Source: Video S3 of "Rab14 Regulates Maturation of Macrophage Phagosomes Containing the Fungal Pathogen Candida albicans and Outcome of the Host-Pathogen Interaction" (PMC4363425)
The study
The authors add live C. albicans to cultured macrophages, about three fungal cells per macrophage, film uptake at 37°C, and test the role of Rab14 using tagged proteins, dominant negative variants and siRNA knockdown.

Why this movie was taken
It is a control for movies of wild-type eGFP-Rab14. RAW 264.7 mouse macrophages were transfected with eGFP-Rab14 S25N, a dominant negative variant locked in the inactive GDP-bound state. Green shows where this variant is; cells without green are not visibly expressing it. The fungus carries no stated fluorescent label and is seen in transmitted light. Layout: top left, green fluorescence; top right, differential interference contrast; bottom left, merge; bottom right, empty grey. The dashed outlines and handles are software marks. The methods give one image per minute for up to 6 h, but no clock is seen in the frames supplied, so the interval of this file is not confirmed. No scale value is readable.

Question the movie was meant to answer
Where is the inactive Rab14 variant in the macrophage before, during and after uptake of C. albicans, and does its distribution around the ingested fungus change?

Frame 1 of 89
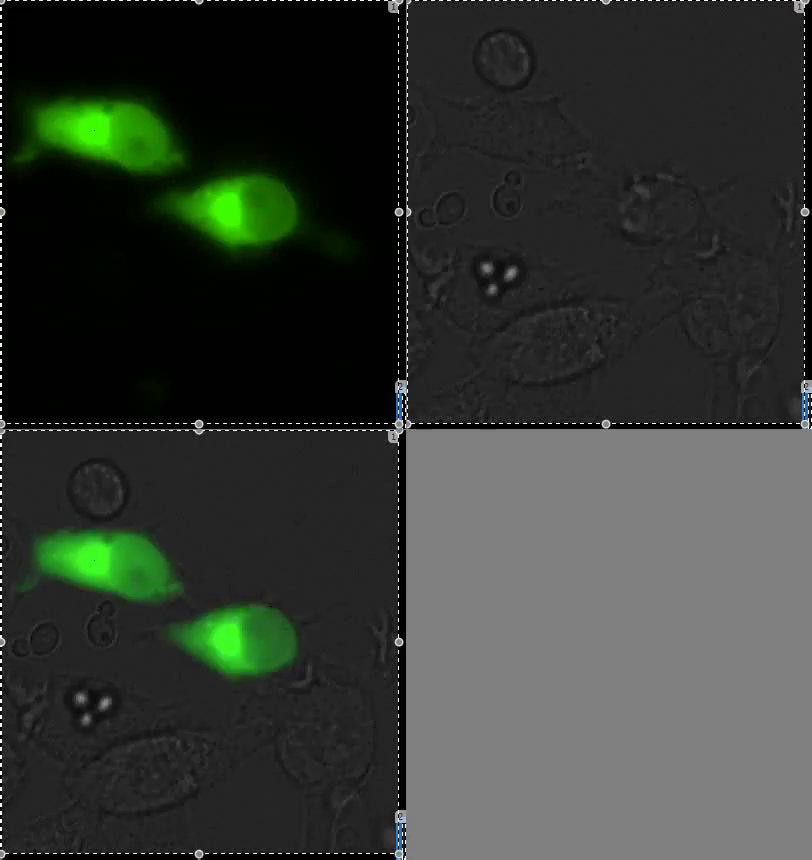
Rab14 is a small GTPase that, in its GTP-bound form, sits on trans-Golgi, endosomal and some phagosomal membranes and recruits effectors that direct vesicle traffic. GDP-bound Rabs are generally held in the cytosol by GDI, but S25N need not be fully soluble: in HeLa cells it is mostly membrane-anchored and trapped at the Golgi [PMC2989924], probably because it holds on to an activator there. The experiment asks whether this inactive variant can still gather around a phagosome when a macrophage engulfs *C. albicans*, a fungus that can switch from yeast to hyphae and strain the phagosome from inside.

Uptake by the expressing cells has not visibly begun. Two elongated macrophages express eGFP-Rab14 S25N, which fills the cytoplasm and extends into their processes, so a soluble pool is present. Each has a dimmer rounded area, probably the nucleus, beside an intense patch. That patch could be variant held at the Golgi or recycling endosomes, or simply thicker cytoplasm, and its near-saturated signal hides any finer structure. No fluorescent ring marks a phagosome. Budding yeast lie in the gap below the upper expressing cell, apparently free and without hyphae. The neighbouring macrophages show little or no eGFP, and one carries three refractile bodies of uncertain identity.

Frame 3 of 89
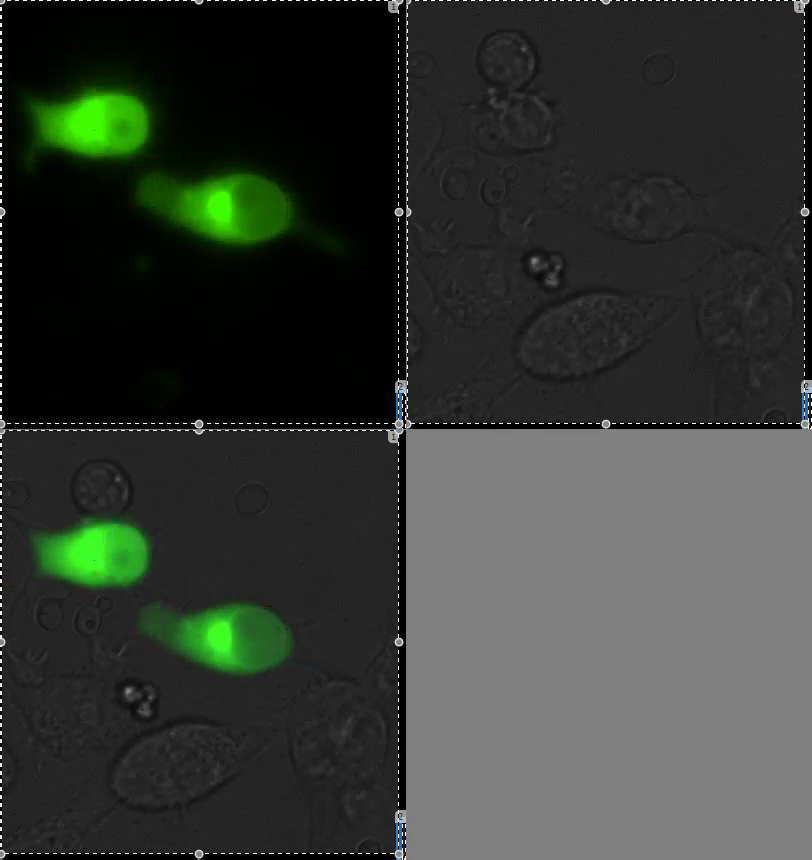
The two expressing macrophages are remodelling their edges, probably by actin-driven protrusion and myosin-based retraction, but neither has visibly engulfed a fungus. The upper cell pulls in the end nearest its partner and becomes shorter and rounder, while ruffles appear where it meets the unlabelled round cell. The lower cell keeps its thin rear process and pushes out a broad, blunt protrusion toward the gap where the budding yeast lie. This could be a search for the fungus or ordinary motility; the yeast still look free, without visible hyphae.

eGFP-Rab14 S25N fills the new protrusion dimly and evenly, as a soluble protein would in a thin sheet, with no cup or ring. In the lower cell the intense patch stays beside the nucleus while the cytoplasm spreads, which slightly favours a juxtanuclear pool, though thickness still matters. A faint new signal coincides with the neighbour's refractile bodies, so it is probably autofluorescence or scatter rather than recruited variant.

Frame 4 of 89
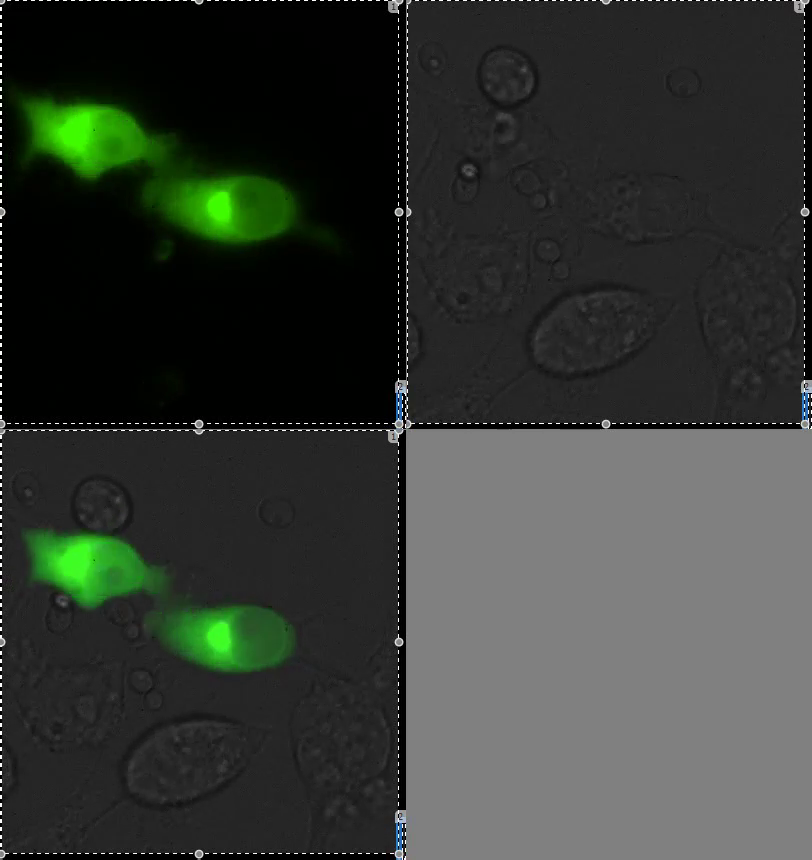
The upper expressing macrophage switches from retraction to protrusion, probably by renewed actin assembly at its edge. It extends a short lobe toward yeast below it and a thin process from the end it had just withdrawn, nearly meeting the lower cell's broadened, dimmer front. Budding yeast now lie very close to both cells, and some have shifted, so they may be drifting or being nudged. Contact is plausible, but I see no closed cup or ingested fungus.

eGFP-Rab14 S25N enters the new extensions diffusely, without a ring or crescent facing the yeast. The intense patch stays beside the probable nucleus in both cells despite their reshaping, further supporting a juxtanuclear pool.

I would revise the earlier refractile bodies: two joined, yeast-like outlines now occupy nearly that position, so they were probably *Candida* out of focus. The faint signal there is now a small arc slightly beside the yeast, possibly autofluorescence displaced by movement between channels; it does not establish Rab14 recruitment.

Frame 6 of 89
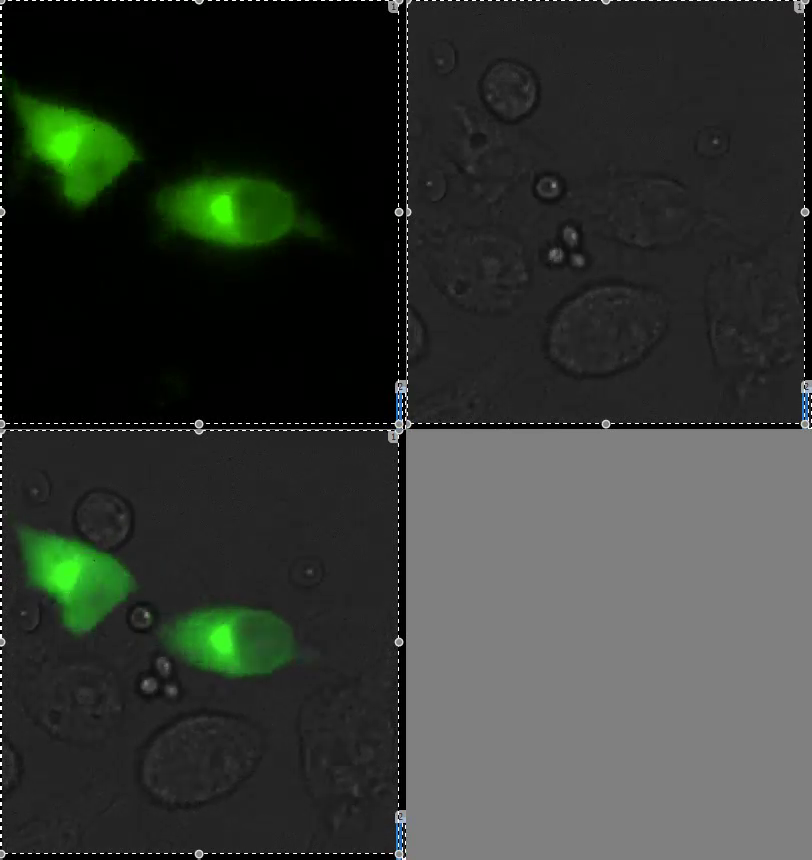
The upper macrophage shifts its protrusive activity from its partner toward the fungi below. Its process toward the lower cell first thins, then withdraws to a short point, while the lobe beneath its body lengthens and broadens. Actin assembly probably drives the lobe while contraction empties the process. The lower macrophage draws in its broad front and keeps its thin rear process.

A single refractile yeast now lies in the gap that opens between the two cells, and a cluster of three sits below it. None has a visible hypha or is clearly internalized. Another lies beside the new lobe, where contact is possible but no cup is evident.

eGFP-Rab14 S25N fills the lobe without a rim facing the yeast. The juxtanuclear patch persists in both cells and looks more compact in the upper one. Near the cluster, the faint arc has vanished although yeast remain, further weakening any case for recruitment. The cluster's return to a refractile appearance supports reading the original bodies as yeast seen at another focus.

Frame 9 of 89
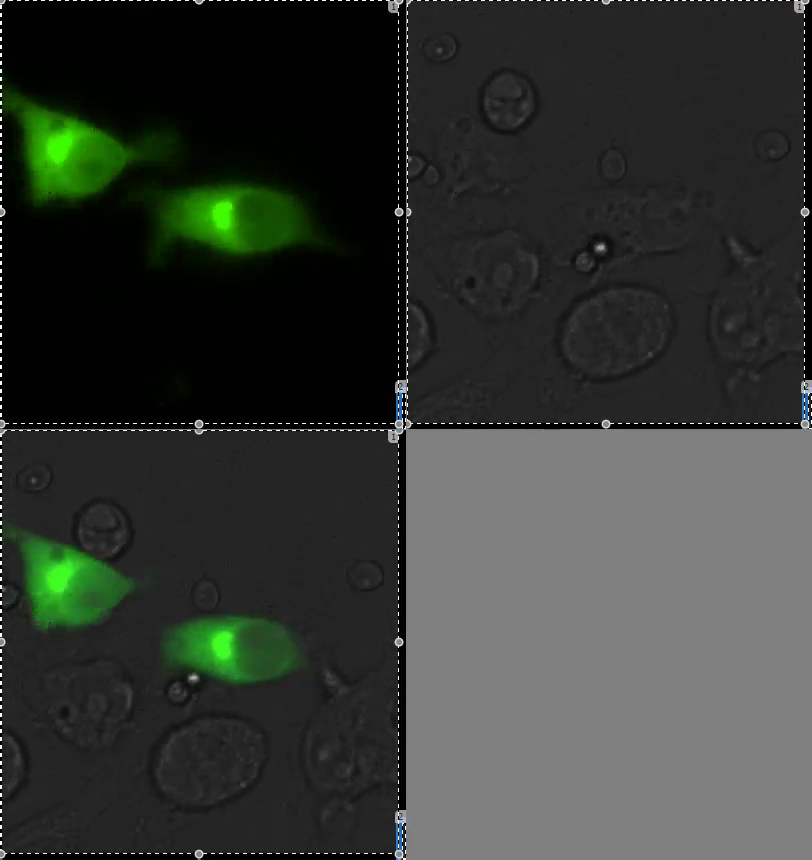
The expressing macrophages are redirecting their edges around nearby fungi, but I see no completed uptake. The upper cell first flanks a yeast between its lower lobe and a transient side process. It then draws both back, leaving that yeast at its margin, and extends a thin, dim process toward its partner. The lower cell sends a short process from its front beside two yeast just below it. This could be an early attempt at capture, but the yeast still lie outside the labelled cytoplasm. Only two of the cluster's three bodies remain visible, and the third may have drifted or left focus.

A round compartment that excludes eGFP-Rab14 S25N appears beside the upper cell's juxtanuclear patch and persists. It is probably a vacuole or macropinosome; a small phagosome is possible, but no fungus is clearly identifiable inside. No distinct rim surrounds it, and both juxtanuclear patches remain, so the variant shows no detectable redistribution to this compartment or to the nearby yeast.

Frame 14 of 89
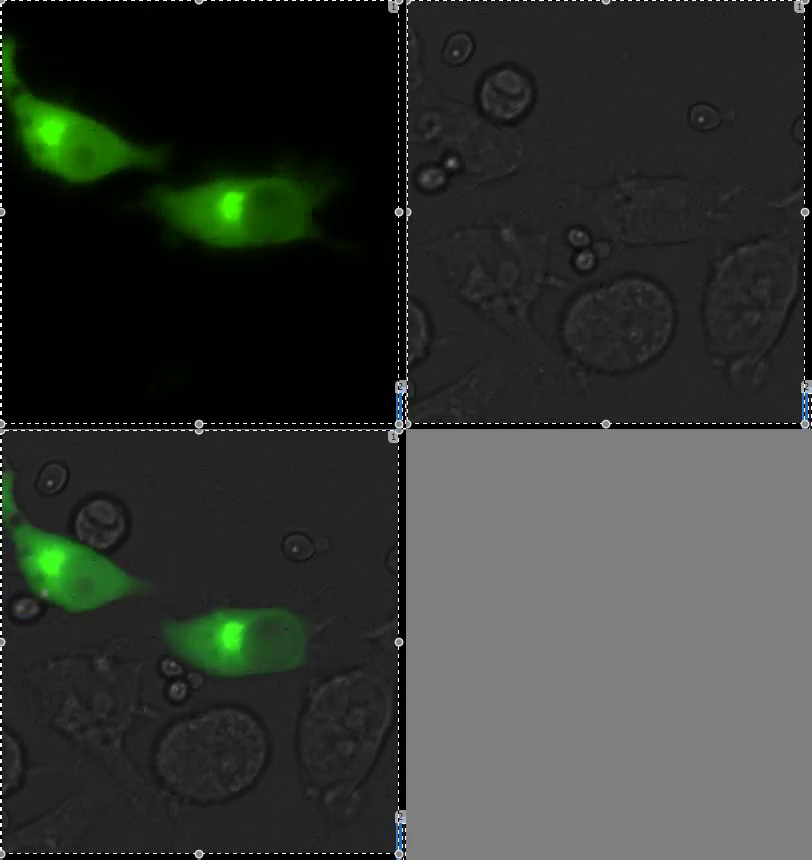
The upper macrophage engages a yeast without holding onto it. Its lower lobe advances until the fungus overlaps labelled cytoplasm, then draws back and leaves a yeast with an attached bud at the cell margin. This could be a failed capture, but the yeast turned brightly refractile during the overlap, so it may simply have sat above the lobe. The cell then becomes slimmer and sends a thick process away from its partner.

The lower macrophage withdraws the small process beside the yeast cluster and spreads a thin, dim sheet from its opposite end, probably by new actin assembly there. Its contact with the fungi has therefore not steered sustained protrusion. The cluster's third body returns, so it had most likely left focus. I see no hyphae.

eGFP-Rab14 S25N fills the new extensions diffusely and forms no rim at the overlapping yeast. Both juxtanuclear patches persist. Without confirmed uptake, this does not yet test recruitment to a phagosome.

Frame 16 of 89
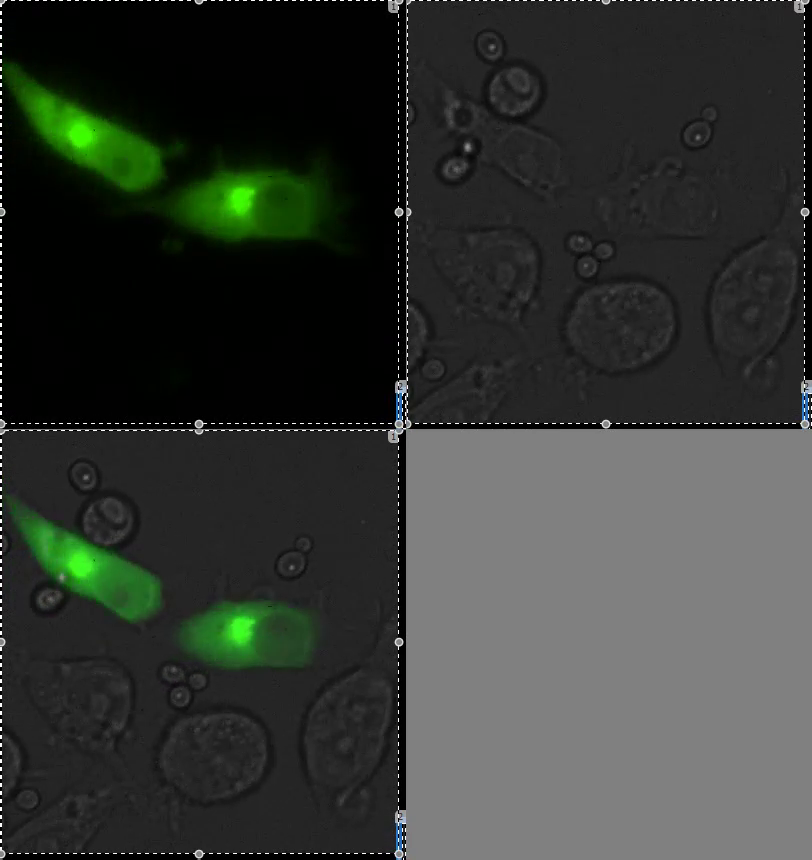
The upper macrophage changes direction. It briefly pushes a corner downward, then pulls its sides in and becomes a spindle with a blunt front and small ruffles facing its partner, as actin assembly there and contraction along the flanks would produce. The budding yeast at its margin shifts the same way as the cell body but only about half as far. It may be tethered to the surface, but free yeast drift over similar distances, so binding is only a guess, and no cup closes around it.

The lower macrophage extends a thin process toward its partner and ruffles along its upper edge. A faint patch of eGFP-Rab14 S25N signal now overlies one yeast of the cluster below. It may be a thin process touching that yeast, or autofluorescence, and it is far dimmer than the cytoplasm.

Both juxtanuclear patches persist, with no rim at either fungus. In the upper cell a round, dark vacuole-like body lies on the rear side of the patch beside a ruffled edge, and no yeast is evident in it. It is probably a macropinosome, and it is distinct from the dark spot inside the nuclear area at the front, which is probably the nucleolus.

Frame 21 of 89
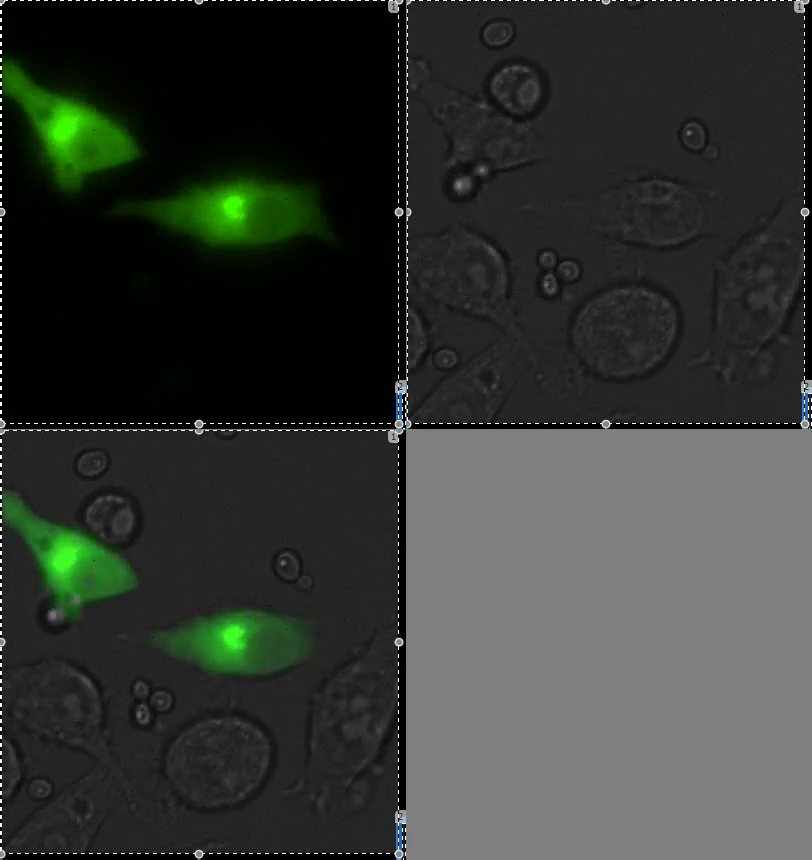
The upper macrophage probes its attached yeast again. Its spindle-shaped body shortens into a triangle, probably by contraction, while a lobe reaches toward the budding fungus, withdraws, then returns broader. The lobe now overlaps the bud and borders the mother cell. The repeated, local protrusion and continued attachment fit an attempt at engulfment, but the mother remains largely outside and no cup closes. The lower macrophage ruffles, extends and draws back a process from its far end, and keeps a thin one toward its partner.

eGFP-Rab14 S25N fills the lobe without a rim at the yeast. Small round areas in the upper cell's cytoplasm exclude it and are probably vacuoles or macropinosomes; they too lack a distinct rim. In the lower cell, the juxtanuclear patch looks lobed and notched, which fits clustered membranes better than thickness alone, though soluble variant among them could contribute.

The faint signal at the three-yeast cluster follows the fungi as they drift away from the cell, so autofluorescence or scatter now explains it better than a touching process.

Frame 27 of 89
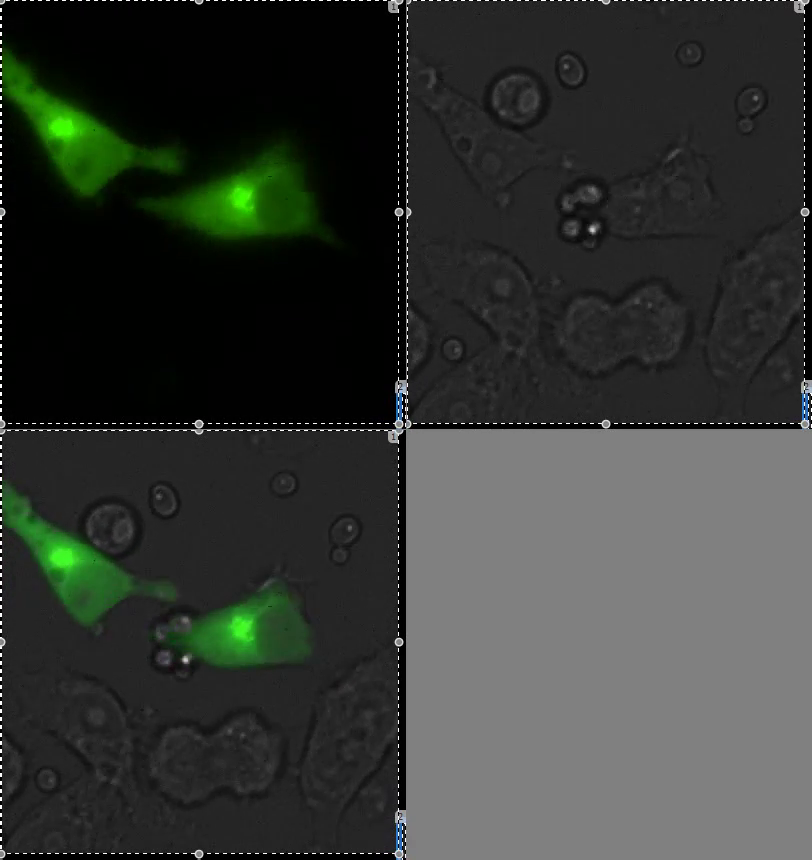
The lower macrophage has become the main captor. It sends out a branched process that fuses into a broader finger reaching the budding yeast held by its partner. That yeast leaves the upper cell and gathers with the three-yeast cluster at the finger's tip. As the finger shortens, the fungi move with it to the cell front, probably bound by surface receptors and pulled by actomyosin. They now flank the tip, with no closed cup, clear internalization or hyphae. The upper cell's earlier attachment was therefore not enough for uptake; it probes the gap again, then keeps a process toward its partner.

eGFP-Rab14 S25N enters the capturing finger diffusely, with no rim or crescent around the fungi. The lobed juxtanuclear pool stays in place, so capture causes no visible redistribution.

Nearby, the large round unlabelled macrophage elongates and pinches into two lobes: it was probably mitotic and is now in cytokinesis, its furrow presumably tightened by an actomyosin ring.

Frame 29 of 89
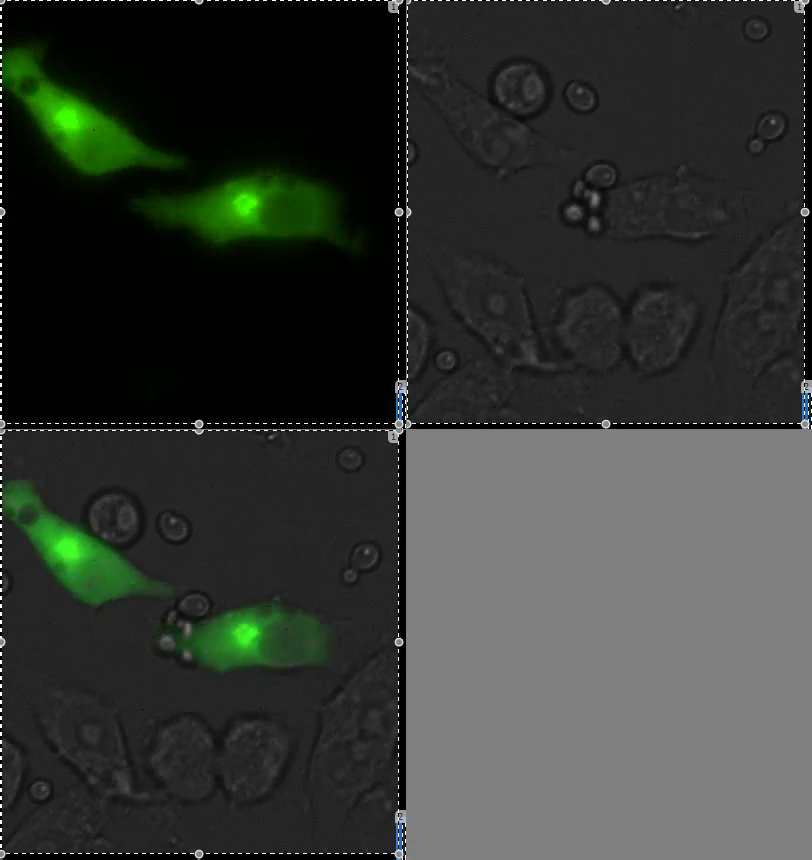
The lower macrophage still holds its fungi without visibly enclosing them. Its pointed front becomes a broader, ragged lobe between the larger yeast above and the brighter bodies below, which now sit closer together. Renewed actin assembly probably spreads this lobe, while the corner at the opposite end draws in and leaves the body oblong. This may be the start of wrapping, but the fungi remain at its edges and show no hyphae.

eGFP-Rab14 S25N fills the lobe dimly, with no crescent against the yeast, and the juxtanuclear patch stays in place.

In the upper cell's rear process, a round compartment that excludes the variant becomes larger and sharper beneath a ruffling edge. It is probably a macropinosome that formed there or grew by fusion; no fungus is evident inside and no rim surrounds it.

The unlabelled dividing macrophage furrows rapidly, leaving two rounded daughters joined at most by a narrow bridge, which strengthens the cytokinesis reading.

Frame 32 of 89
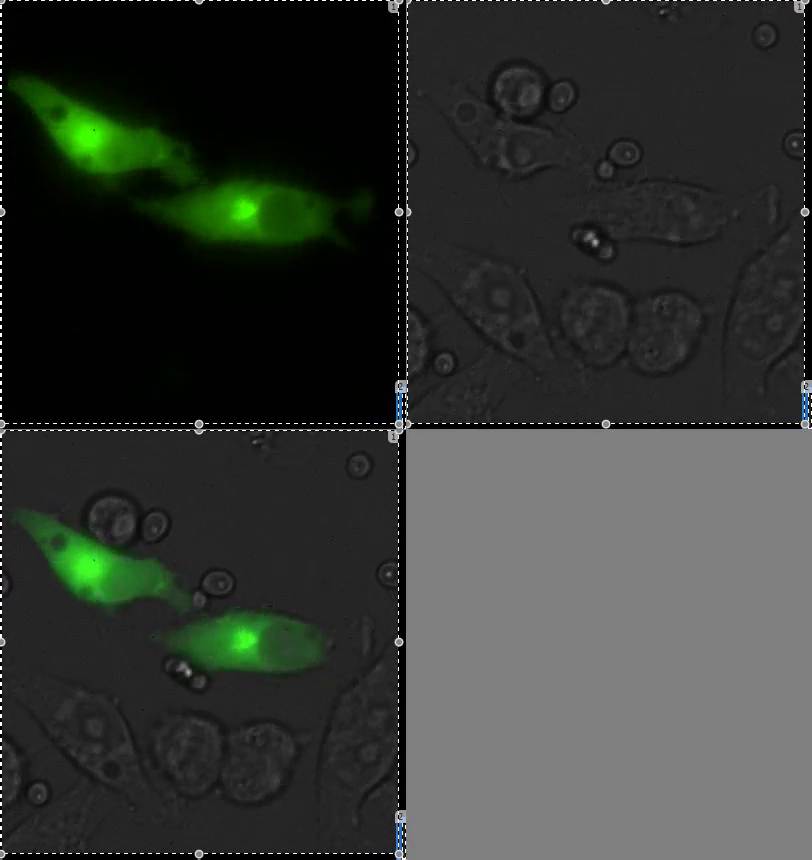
The lower macrophage loses its hold on the gathered fungi. They stay at its front at first, then separate: the budding yeast moves up toward the partner, while the brighter cluster slips beneath the front, which narrows to a dim taper. Contact was therefore reversible, and calling this cell the main captor at frame 27 was too strong. Its opposite end extends a forked, ruffling process, so membrane activity has moved away from the fungi.

The upper macrophage shifts bodily toward its partner. Its rear tapers as its front broadens and ruffles, last and fastest, until the tip lies beside the yeast's bud, consistent with actin-driven advance and rear contraction. A small round area near the tip excludes eGFP-Rab14 S25N but does not coincide with the bud. It is probably a new macropinosome, and its slightly brighter border could be folded membrane. The older rear vacuole travels with the cell and remains without a clear rim.

Both juxtanuclear pools persist. The daughter cells remain rounded and closely apposed.

